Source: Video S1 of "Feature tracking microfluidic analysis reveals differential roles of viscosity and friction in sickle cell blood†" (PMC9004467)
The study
The authors perfuse blood from people with sickle cell disease (HbSS) or healthy donors (HbAA) through a PDMS microfluidic device with controlled oxygen, film it, and track red blood cells by computer vision to obtain velocity profiles across the channel and study flow properties.

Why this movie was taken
It is a representative recording of HbSS blood at 21% oxygen, driven at 1.5 psi, average velocity about 700 µm/s. In the study's protocol, plasma is replaced by phosphate buffered saline, hematocrit is set to 25%, and the device is kept at 37 °C. Imaging is bright field at 40×, with no label or added tracer; the red blood cells themselves are the contrast. Single panel: a straight channel, about 20.6 µm wide and 15 µm deep, with walls above and below. Study recordings were usually above 400 frames per second, but this file's frame interval and playback speed are not stated. No scale bar or clock is printed.

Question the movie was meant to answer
How do red blood cells move at different positions across the channel width, from the centre to the walls?

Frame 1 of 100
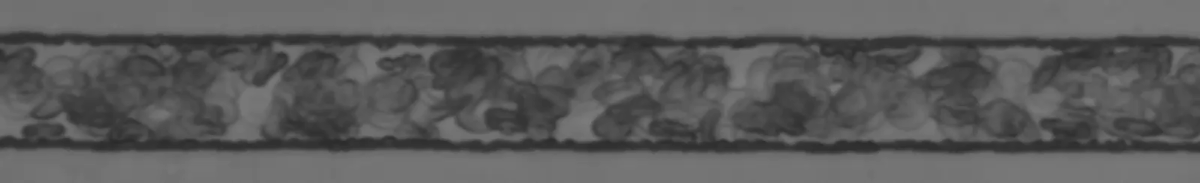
Red blood cells from a person with sickle cell disease fill a channel only two to three cell diameters wide, similar in scale to a small arteriole or venule. Pressure drives the suspension, and drag at the walls should make cells there travel slower than those in the centre. Healthy red cells deform and drift inward, leaving a cell-poor layer that lubricates the wall; in other work, stiff sickle cells tend to be displaced outward. At 21% oxygen, HbS should be mostly oxygenated and unpolymerised, so most cells should remain deformable, although dehydrated or irreversibly sickled cells can stay stiff. With buffer replacing plasma, fibrinogen-driven stacking should be minimal. The experiment asks how cell speed varies from centre to wall.

Here the cells are crowded but unevenly spaced, with dense clusters separated by clear pockets of buffer. Because the channel is about 15 µm deep, cells overlap along the light path, so dark clusters need not be adherent aggregates. Some cells appear as pale, rounded discs, while others, several beside the lower wall, are dark, narrow profiles lying along the channel, probably discs seen edge-on or dense cells. Cells reach close to both walls without a wide, continuous cell-free layer, and none spans or plugs the channel. One frame cannot show speed, adhesion or stiffness.

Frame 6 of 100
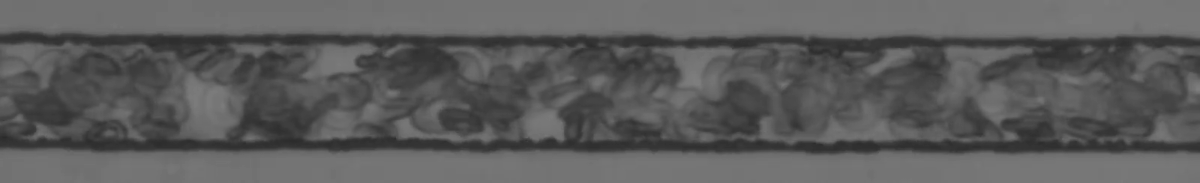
The red cells are moving together along the channel, and wall drag is already shearing the suspension. Over these five frames, cell clusters near the midline and the large buffer pocket travel about 8 to 9 µm, judged against the channel width, while several cells skimming the lower wall cover roughly half to three quarters of that. A dark cell beside the upper wall advances only a micron or two. It may be rolling in the slowest layer or briefly adhering; its slight movement argues against firm arrest.

Neighbouring cells also change their outline as they travel: near the lower wall, one narrow dark profile opens into a ring, and a flat-lying group turns more upright. This favours discs turning in the shear over permanently rod-like sickled cells, at least for these. Buffer is less viscous than plasma, which probably favours tumbling over steady membrane tank-treading. Most clusters keep their neighbours, but over so short a distance that does not show adhesion.

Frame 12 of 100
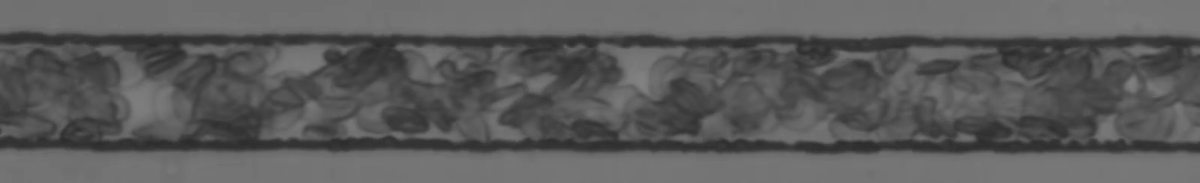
Wall drag keeps shearing the suspension, so the fast core is now overtaking the cells beside the walls. The large buffer pocket and midline clusters travel about 11 µm over six frames, while a ring-shaped cell at the lower wall covers only about 5 µm. The pocket, carried with the core, therefore closes on that cell, and a wall-hugging cell comes into view beneath it. Midline clusters largely keep their spacing, which suggests a blunt core with most of the shear near the walls.

Near the upper wall, several parallel, tilted cells move about 8 µm and lie flatter, as expected when their inner ends travel faster than their outer ends. They may simply be packed in parallel; staying together this briefly does not establish adhesion. The slow dark cell at the upper wall has again moved only 1 to 2 µm. It still creeps, perhaps through weak, transient contact or simply by lying in the slowest fluid.

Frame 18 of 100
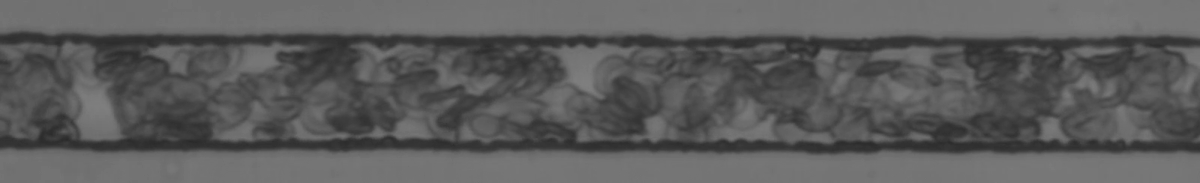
Core cells keep overtaking those at the walls, and now they also catch up with cells ahead of them. The large buffer pocket narrows by roughly a third: its trailing cells travel about 11 to 12 µm while its leading cells cover about 10 µm, and the shape of its trailing margin also changes. The trailing cells tuck beneath the tilted group near the upper wall, which advances about 9 µm and keeps flattening. A pale disc facing us at the pocket's rear gives way to a straight, steep margin, probably as it turns edge-on or neighbours move up around it.

At the lower wall, the ring-like cell moves about 5 µm and darkens into a compact profile, consistent with further tumbling. The slow cell at the upper wall creeps roughly 2 µm while neighbours stream past, so it is neither firmly arrested nor blocking flow; weak contact remains possible. If the mean speed is near 700 µm/s, these displacements imply roughly 15 ms for the interval, so cell rearrangement is fast.

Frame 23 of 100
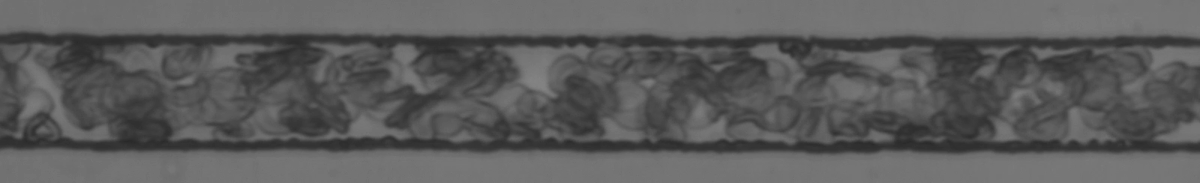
The red cells keep flowing steadily, with a core that moves almost as one block while the layers beside the walls lag. Cells facing the open buffer pocket beneath the upper wall, including a pale face-on disc and the dark group leading the pocket, each travel about 9 µm in nearly equal steps and keep their spacing. This suggests little shear there, so most of it is probably confined close to the walls. Crowding probably blunts the profile, although the channel's limited depth also slows cells above and below the focal plane.

A rounded cell nearer the upper wall moves only about 6 µm, so the core slides past beneath it. At the lower wall, the compact cell advances about 4 µm and reopens into an angular outline with an inner contour. Its repeated opening and closing supports tumbling, though the angular shape could also mean reduced deformability. The slow upper-wall cell creeps about 1.5 µm, still neither arrested nor gathering neighbours.

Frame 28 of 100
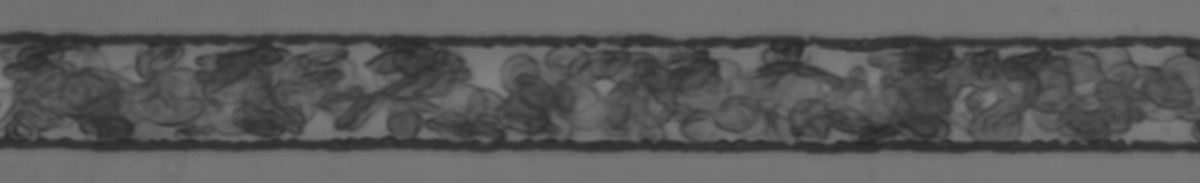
The core continues to travel as a nearly rigid plug, while wall drag holds back the edge cells. The cells bordering the buffer pocket under the upper wall, on its leading and trailing sides and beneath it, each move about 9 to 10 µm, and the pocket keeps its shape. A straight, oblique dark profile in the core moves about as far with little rotation, as expected where shear, and so torque, is low. It could be edge-on discs overlapping end to end or a stiff elongated cell; the image cannot distinguish these.

Near the lower wall, one face-on disc about 6 µm across catches another. The faster disc travels about 9 µm and the slower one only about 4 to 5 µm, until their outlines coincide and look like a single darker cell. Because they overlap at the same distance from the side wall, the slower disc probably lies nearer the channel's roof or floor, where drag also acts. The angular lower-wall cell moves about 4 µm, and its peaked outline becomes lower and rounder as the core overtakes it. That could be turning or bending, and makes fixed stiffness less compelling. The slow upper-wall cell creeps only 1 to 2 µm.

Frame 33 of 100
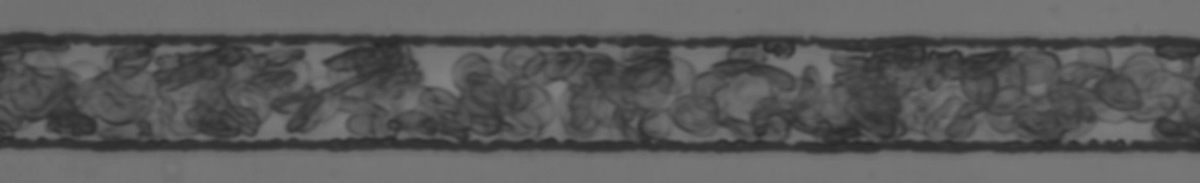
The core still advances as a nearly rigid block: the cells leading, trailing and lining the buffer pocket under the upper wall each travel about 9 to 10 µm in almost equal steps. The pale trailing disc keeps its round outline, while the dimpled cell beneath the pocket becomes flatter and more oblique, so it is probably tilting where shear begins below the core.

The long, oblique profile ahead now separates into a thick lower limb and a thinner line with another edge crossing it. That favours overlapping, edge-on discs over one stiff sickled cell. Near the lower wall, the two superimposed face-on discs draw apart. The faster one leads, having moved about 8 µm, while the edges of the slower one drop behind at about 4 to 5 µm, so the pass is completed with no sign that either disc holds the other. Such a difference at one distance from the side wall shows that a cell's height in the channel probably sets its speed as well.

A long, arched profile passes beneath the slow upper-wall cell, which creeps only about 1.5 µm. It remains mobile, without capturing passing cells.

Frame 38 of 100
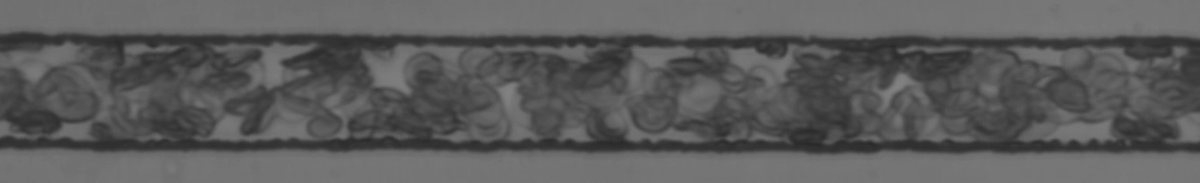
The core still slides as a nearly rigid block past cells held back at the walls. Cells lining the buffer pocket travel about 10 µm, and the pale trailing disc keeps its outline. Right beside the upper wall, a faint cell slips out from behind the dark group leading the pocket, having moved only 3 to 4 µm. It is being left behind, so the speed drops steeply within about one cell thickness of the wall.

Near the lower wall, the leading face-on disc of the pair that crossed advances about 8 µm and shows a clear outline as overlapping cells move off it, so its partial masking was overlap rather than deformation. The long arched profile shortens into separate lens-like and ring-like outlines, which favours several overlapping cells over one elongated sickle. Below it, a face-on disc about 9 µm wide keeps its size and moves nearly 9 µm while another cell's outline slides across its upper part.

The slow upper-wall cell again creeps about 1.5 µm, without stopping or gathering neighbours.

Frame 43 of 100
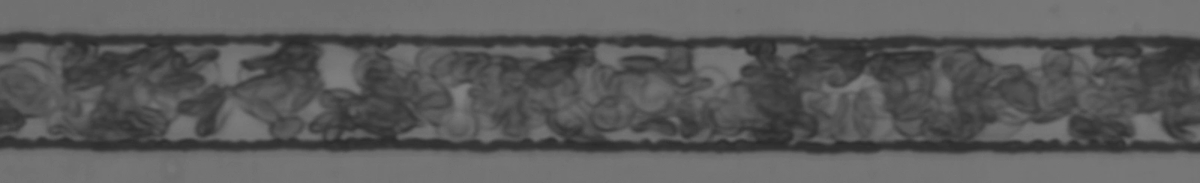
The core keeps sliding as a nearly rigid block, and over this interval it begins to overtake a wall cell. The faint cell beside the upper wall, which had just slipped into the buffer pocket, creeps only about 3 µm. The pocket and the pale disc trailing it advance about 10 µm, so the disc's rim catches up and starts to overlap the laggard. The disc stays round while passing so close, with no sign of being pulled or held, so drag can explain the lag without adhesion.

Farther upstream, wall drag is also shearing a dense cluster: its upper part moves about 9 to 10 µm, but the dark cells at its lower-wall end move only about 6 to 7 µm. Its upper part now reaches the slow upper-wall cell, which itself creeps about 2 µm. The cluster's outlines overlap this cell, so any contact is unresolved, but the crowd is not visibly held up. The forked, dark profile in the core moves without much rotation, consistent with low shear there.

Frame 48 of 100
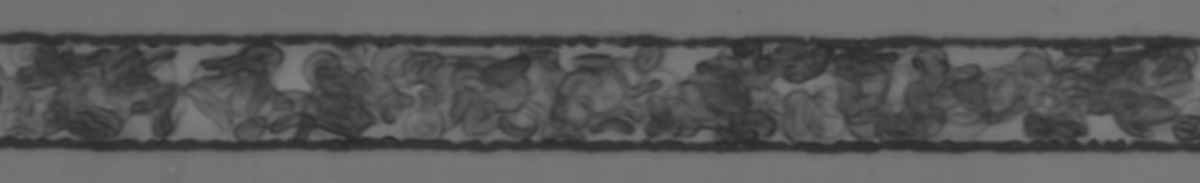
The core keeps sliding past the wall cells, and the slow upper-wall cell now survives a crowded encounter. The dense cluster that overlapped it moves about 9 to 10 µm and passes downstream, while the slow cell creeps 2 to 3 µm with no cells visibly held to it. Wall drag or weak, transient contact still fits better than firm adhesion. The cluster's lower-wall end covers only about 6 to 7 µm, so the cluster leans further.

The pale disc behind the buffer pocket travels nearly 10 µm and keeps its round rim. A faint, slow outline between it and the wall shows behind the rim, probably the laggard, as the disc moves ahead of it.

Farther upstream, a small cell at the upper wall falls behind the flat cell it overlapped, moving about 6 µm against about 9 µm, and its outline becomes rounder, probably as shear turns it. Near the lower wall, an arched cell sharpens in profile; turning, bending or a fixed curved shape could explain this.

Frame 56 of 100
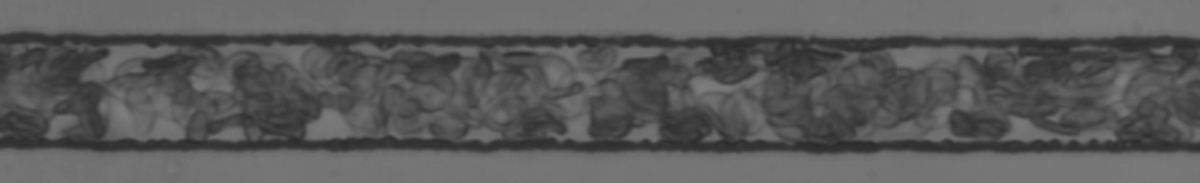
The core keeps its block-like motion over this longer, eight-frame interval, travelling about 14 to 16 µm, while shear at its edges turns and separates cells. A dark, steep cell ahead of the lower buffer pocket nearly bridges from core to wall. Its inner end advances faster than its foot, so it becomes more upright, as expected if wall drag slows the foot.

At the upper wall, the small rounded cell moves about 10 µm and the flat cell ahead about 14 µm, widening their gap. The slow upper-wall cell creeps roughly 4 to 5 µm as another dark group overlaps it, without an obvious jam. Its pace, about 0.5 µm per frame, exceeds the 0.3 µm per frame it kept before crowds reached it, so passing cells may be dragging it along; weak contact remains possible. By contrast, a compact cell centred about 4 µm from the lower wall nearly matches the core, supporting a steep speed drop close to the wall.

The arched lower cell keeps a hooked trailing tip while other dark outlines overlap the rest of it. It moves about 13 µm, much like its small, cup-shaped neighbour downstream, so neither gains on the other and its full shape is unresolved.

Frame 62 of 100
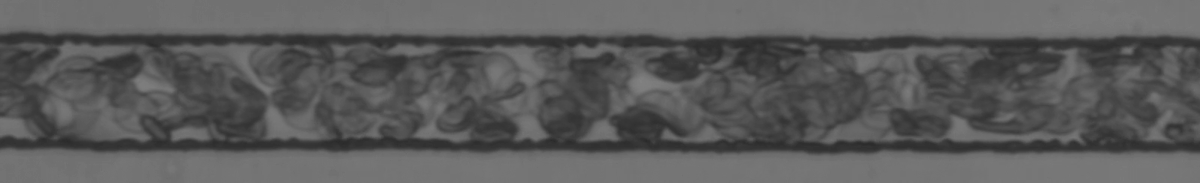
Shear near the lower wall keeps turning the steep cell ahead of the lower buffer pocket. It has passed upright and now leans downstream, its inner end advancing about 12 µm and its foot about 9 µm, and a smaller upright oval behind it leans over in the same direction. This steady, one-way rotation fits tumbling discs seen edge-on, though stiff elongated cells would turn the same way. The arched lower cell now reads as a flat, dark lens, probably the same cell turned or bent, which makes fixed curvature less likely.

Core cells travel about 11 µm, and the compact cell near the lower wall still matches them. At the upper wall, the slow cell creeps only 2 to 3 µm, while a dark cell that overlapped it moves about 1.6 µm per frame and emerges downstream as a separate oval. The slow cell has therefore let another neighbour pass without visible capture, which again argues against firm adhesion. A dark group behind it along the wall covers about 7 µm, so it is closing in.

Mid-channel, a tall dark group slightly outruns the dark lower-wall cell behind it, and a narrow gap opens where their outlines met. Only faint lines cross the gap, probably rims of pale, out-of-focus cells rather than tethers.

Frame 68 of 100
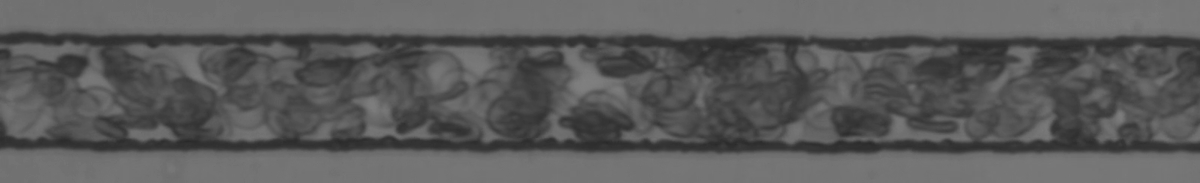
Wall drag keeps sorting the cells into faster and slower layers, so core cells travel about 11 µm while one crowd catches another wall cell. The dark group behind the slow upper-wall cell covers about 7 to 8 µm and now overlaps it, while the slow cell creeps roughly 3 µm. The group is still moving, but it has not passed, so contact remains unresolved.

At this group's rear, a dark margin hanging from the wall becomes steeper as its inner end outpaces its wall end, as shear predicts. Mid-channel, the tall group slides over the rounded cell ahead, and the gap behind it widens by about 1 µm; the faint lines across it still look like rims of pale cells and hold nothing back. Its narrow upper profile opens into a loop with a clear interior, favouring a turning or bending disc over a rigid rod.

Near the lower wall, a long, flat profile separates into a rod-like outline and rounded cells behind it. Overlap explains much of its length, but the remaining rod could be edge-on discs or one elongated cell.

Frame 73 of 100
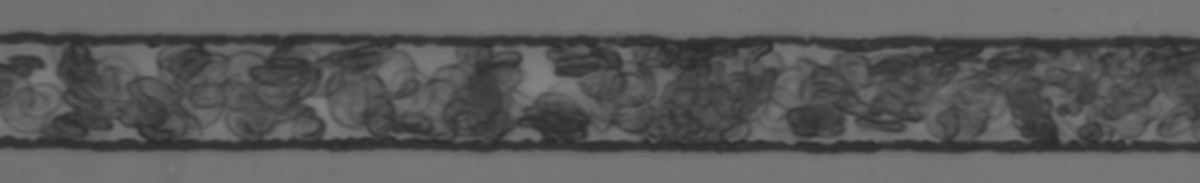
Wall drag is now turning cells at both edges while the core carries on in a block. The core travels about 8 to 9 µm over these five frames. At the upper wall, the dark margin hanging at the rear of the crowded group passes upright and leans downstream: its wall end moves only about 4 µm, its inner end about 6 µm. Farther upstream, a dark column standing on the lower wall tilts the same way, its top covering about 9 µm and its foot about 5 µm. Opposite-handed rotation at the two walls is what a centre-fast profile should produce, and needs no adhesion.

The crowded upper-wall group lags but keeps moving. Its outlines now hide the slow cell, so capture or release cannot be judged.

Near the lower wall, the rod-like profile moves about 9 to 10 µm, gains slightly on the compact cell ahead and tilts; its stiffness remains unresolved. Mid-channel, the tall group and the lower-wall cell behind it advance almost equally, so their separation has stopped widening.

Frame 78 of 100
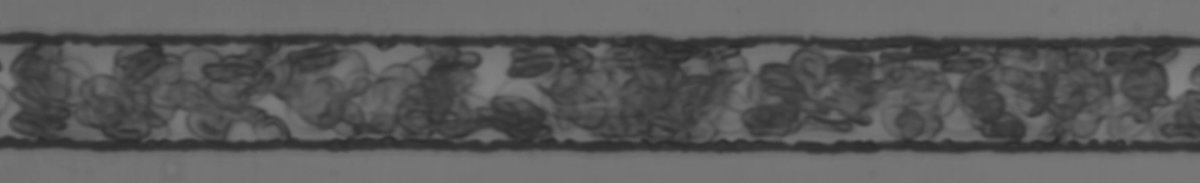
Shear turns and slides cells near both walls. In the dark stack of flat discs bordering the clear buffer pocket near the upper wall, the wall-side disc starts ahead but moves only about 7 µm, while its inner neighbour covers about 9 µm and ends up leading. The stack resembles a rouleau, but this free slip favours crowding over firm cell-cell adhesion. Across the pocket, the tall group and lower-wall cell keep their separation at about 8 to 9 µm each; the faint lines crossing the buffer between them are probably rims of pale, out-of-focus cells.

Beside the lower wall, a cup-shaped cell swings round: its mouth faces downstream at first and then turns toward the wall, so it becomes an arch. The core side leads this rotation, as shear at that wall predicts, so a curved cell is tumbling. Farther upstream, the dark column on the lower wall leans further, its top moving about 9 µm and its foot 7 µm, and resolves into at least two rounded cells, which rules against one long sickle. A dark patch, probably the slow upper-wall cell, creeps about 3 µm within the crowd, which still flows past.

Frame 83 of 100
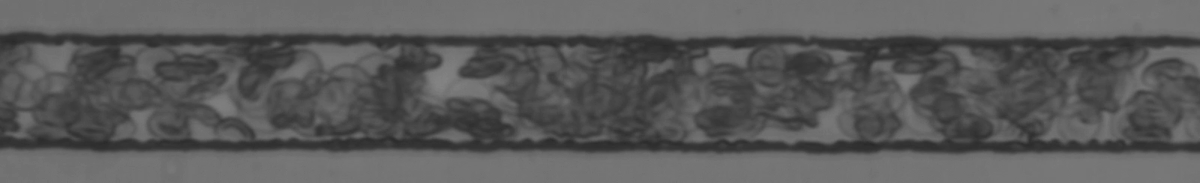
Shear beside the upper wall keeps sliding the stacked discs apart. The inner disc travels nearly 10 µm, the wall-side one about 7 µm, so the inner disc's lead grows to about 3 µm. It also closes on the looped cell at the top of the tall group, which moves nearly 8 µm, and narrows the pocket between them. This sustained slip further weakens the case for firm rouleau-like adhesion. A faint, broad arc beneath the stack travels with the flow, supporting pale, out-of-focus cells as the source of the lines crossing this "clear" pocket.

Farther upstream, a rod-like profile moves nearly 10 µm and slides under a slower wall-side group, whose leading edge develops a steep, dark projection, perhaps a disc turning edge-on. Near the front of the visible flow, another dark, curved profile sharpens beneath a flat cell, likewise suggesting turning or bending. The slow upper-wall cell remains hidden within its crowd, so its contact with the wall cannot be judged, but neighbouring cells still flow past.

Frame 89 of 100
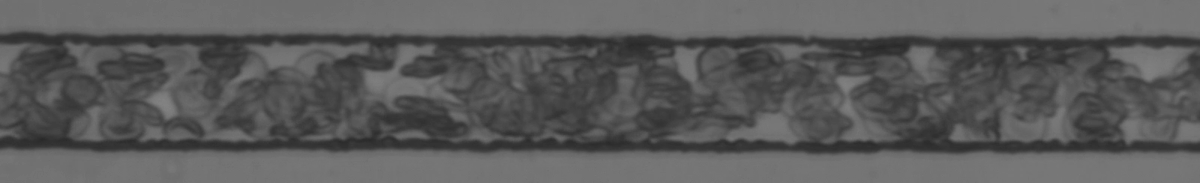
Wall drag grades cell speed across the open buffer pocket. The looped cell, about 4 µm from the upper wall, travels nearly 9 µm. The inner disc just behind it, a little deeper in the stream, covers about 11 µm, and the faint, broad arc near the midline about 12 µm. The inner disc therefore narrows the gap ahead from roughly 3 to 1 µm and begins to slip beneath the looped cell. A flat cell just past the midline moves only about 10 to 11 µm, so crowding or depth also affects speed and the core is not a perfect plug.

Farther upstream, a flat cell travels about 11 µm beneath a dark wall-side patch that covers only about 5 µm. Their overlapping outlines form a long, thin profile, again without needing an elongated sickle; the earlier steep projection there is no longer distinct, perhaps because it tilted flat.

The cup-shaped cell beside the lower wall, now an arch with its mouth toward the wall, moves about 10 µm and keeps its curve, leaving its stiffness unresolved. The slow upper-wall patch still creeps, covering roughly 2 to 3 µm within its crowd.

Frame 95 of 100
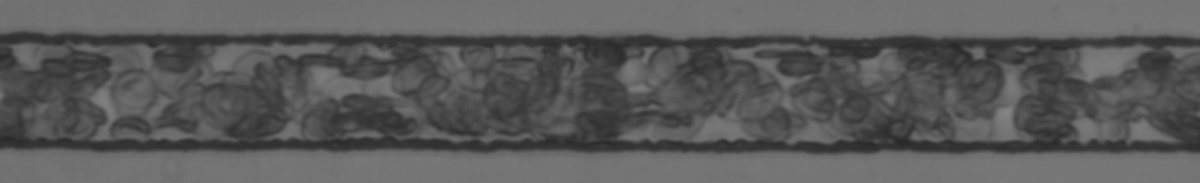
The core keeps sliding past cells held back at the upper wall, and two crowded encounters there show overlap without a jam. A dark core group travels about 12 µm and comes to lie beneath the slow wall-side patch, which creeps about 4 µm. Together they form a dark band that seems to span the channel, but the group's pace does not fall. Cells stacked at different heights explain this better than a plug, and weak wall contact remains possible.

Farther upstream, the long, thin profile separates as shear draws its parts apart: a flat oval moves about 11 µm, a thinner wall-side line about 9 µm and the dark patch above only about 6 µm. This confirms several cells rather than one sickle, and none holds its neighbours.

The inner disc covers about 11 to 12 µm and slips beneath the slower looped cell, so their outlines merge. The arched cell near the lower wall moves about 10 µm with its curve unchanged, consistent with either stable bending or fixed curvature.

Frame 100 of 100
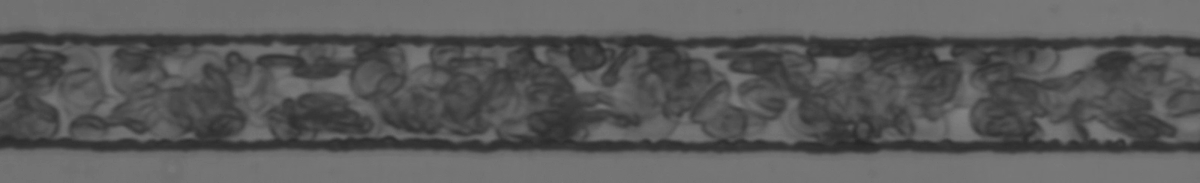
The core keeps moving while wall cells lag, and the dark band that seemed to span the channel now separates. Its core part travels about 10 µm and the slow wall-side patch 3 to 4 µm, so the patch emerges upstream as a distinct rounded cell: the band was overlap, not a plug.

Farther upstream, the inner and upper cells of a cluster cover about 10 µm, its lower-wall cell nearly 9 µm. As they slide on, they expose a pale, face-on disc near the upper wall that creeps only about 4 µm. It probably lies against the channel's roof or floor, where drag also acts; weak adhesion is possible.

The arched cell near the lower wall travels about 8 µm and keeps its dome, while the dark band inside it straightens slightly. A stable bowl shape or fixed curvature both remain possible.

Across the movie, speed falls steeply beside the walls, yet most cells there keep sliding rather than stopping, and crowding and depth add scatter. No cell visibly stops the flow, but stiffness and adhesion remain unmeasured.

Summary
Pressure drives a crowded suspension of sickle-cell-disease red cells along the channel. Drag at the walls holds back the outer cells, and shear slides and turns cells between the layers. Flow stayed steady: core cells covered about 1.9 µm per frame in every quarter of the movie. If the stated mean of 700 µm/s applies, a frame lasts roughly 2.5 ms and the movie roughly a quarter of a second.

From frames 1 to 48, core clusters and a buffer pocket overtook cells at both walls, including one slow upper-wall cell. Between frames 23 and 33, one face-on disc crossed another at the same distance from the lower wall at about twice its speed, which points to drag from the roof or floor too. Crowds passed the slow cell by frames 48 and 62 without a jam. From frames 48 to 73, steep cells at both walls leaned downstream, with opposite-handed rotation, and by frame 78 a cup-shaped cell had tumbled along the lower wall. From frames 73 to 100, stacked discs slid apart, and apparent long profiles and a channel-spanning band separated into individual cells. Most visible cells turned, slid or separated freely, which probably reflects mostly unpolymerised HbS at 21% oxygen, although neither polymer nor stiffness was measured. In other work, sickle cells at 21% oxygen keep mainly to the channel centre when mixed with healthy cells, and gather near the walls only when deoxygenated (PMC12757044).

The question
The movie answers it well in the image plane. The profile is blunt: across roughly the central 9 µm, the typical speed stays within about 5% of its maximum. It falls to about 80 to 85% at 3 µm from either wall line and to about 65 to 75% at 1.5 µm. A parabola would give about half the maximum at 3 µm. Cells at the edges therefore slide along the walls rather than stop, a large apparent slip of the cell layer; the fluid itself, at the wall, is not seen. Individual cells vary more: the slowest upper-wall cell moves at about one sixth of core speed at first and about a quarter to a third later. Frames 1 to 28 and 38 to 48 show the contrast best; frames 83 to 89 show grading across a pocket. A cell about 4 µm from the lower wall matched the core at frames 56 to 62, while one about 4 µm from the upper wall lagged at frame 89. Depth is unresolved, so each value mixes cells at different heights.

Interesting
1. One upper-wall cell creeps while neighbours stream past (frames 1 to 66; its later identity is less certain). It moves about 0.3 µm per frame until about frame 38, then about 0.5 µm per frame once crowds reach it, so passing cells may drag it along or loosen a weak contact. Simply lying in the slowest fluid layer could explain most of it. I am confident of the lag and the faster creep, not of adhesion. Compare HbAA cells and adhesion-blocking wall coatings, with depth-resolved tracking alongside tracer beads.

2. Two different curved cells pass along the lower wall. One is arched at frames 43 to 51 but reads as a flat lens by frame 62. The other is a cup whose mouth faces downstream at frame 73, then the wall by frame 78, and it keeps its arch to frame 100; it probably traces back to a cup opening toward the core at frame 48. Tumbling of a bowl-shaped cell fits the second; whether its shape is a flow-bent disc or a fixed form is open. Longer tracking at several pressures and oxygen levels would separate these.

3. Discs stacked like a rouleau slide past each other (frames 73 to 89) in buffer replacing plasma. Crowding and shear probably align them without firm adhesion; I am moderately confident. Adding back plasma or fibrinogen, and varying hematocrit and shear, would test whether stacks then resist separation.

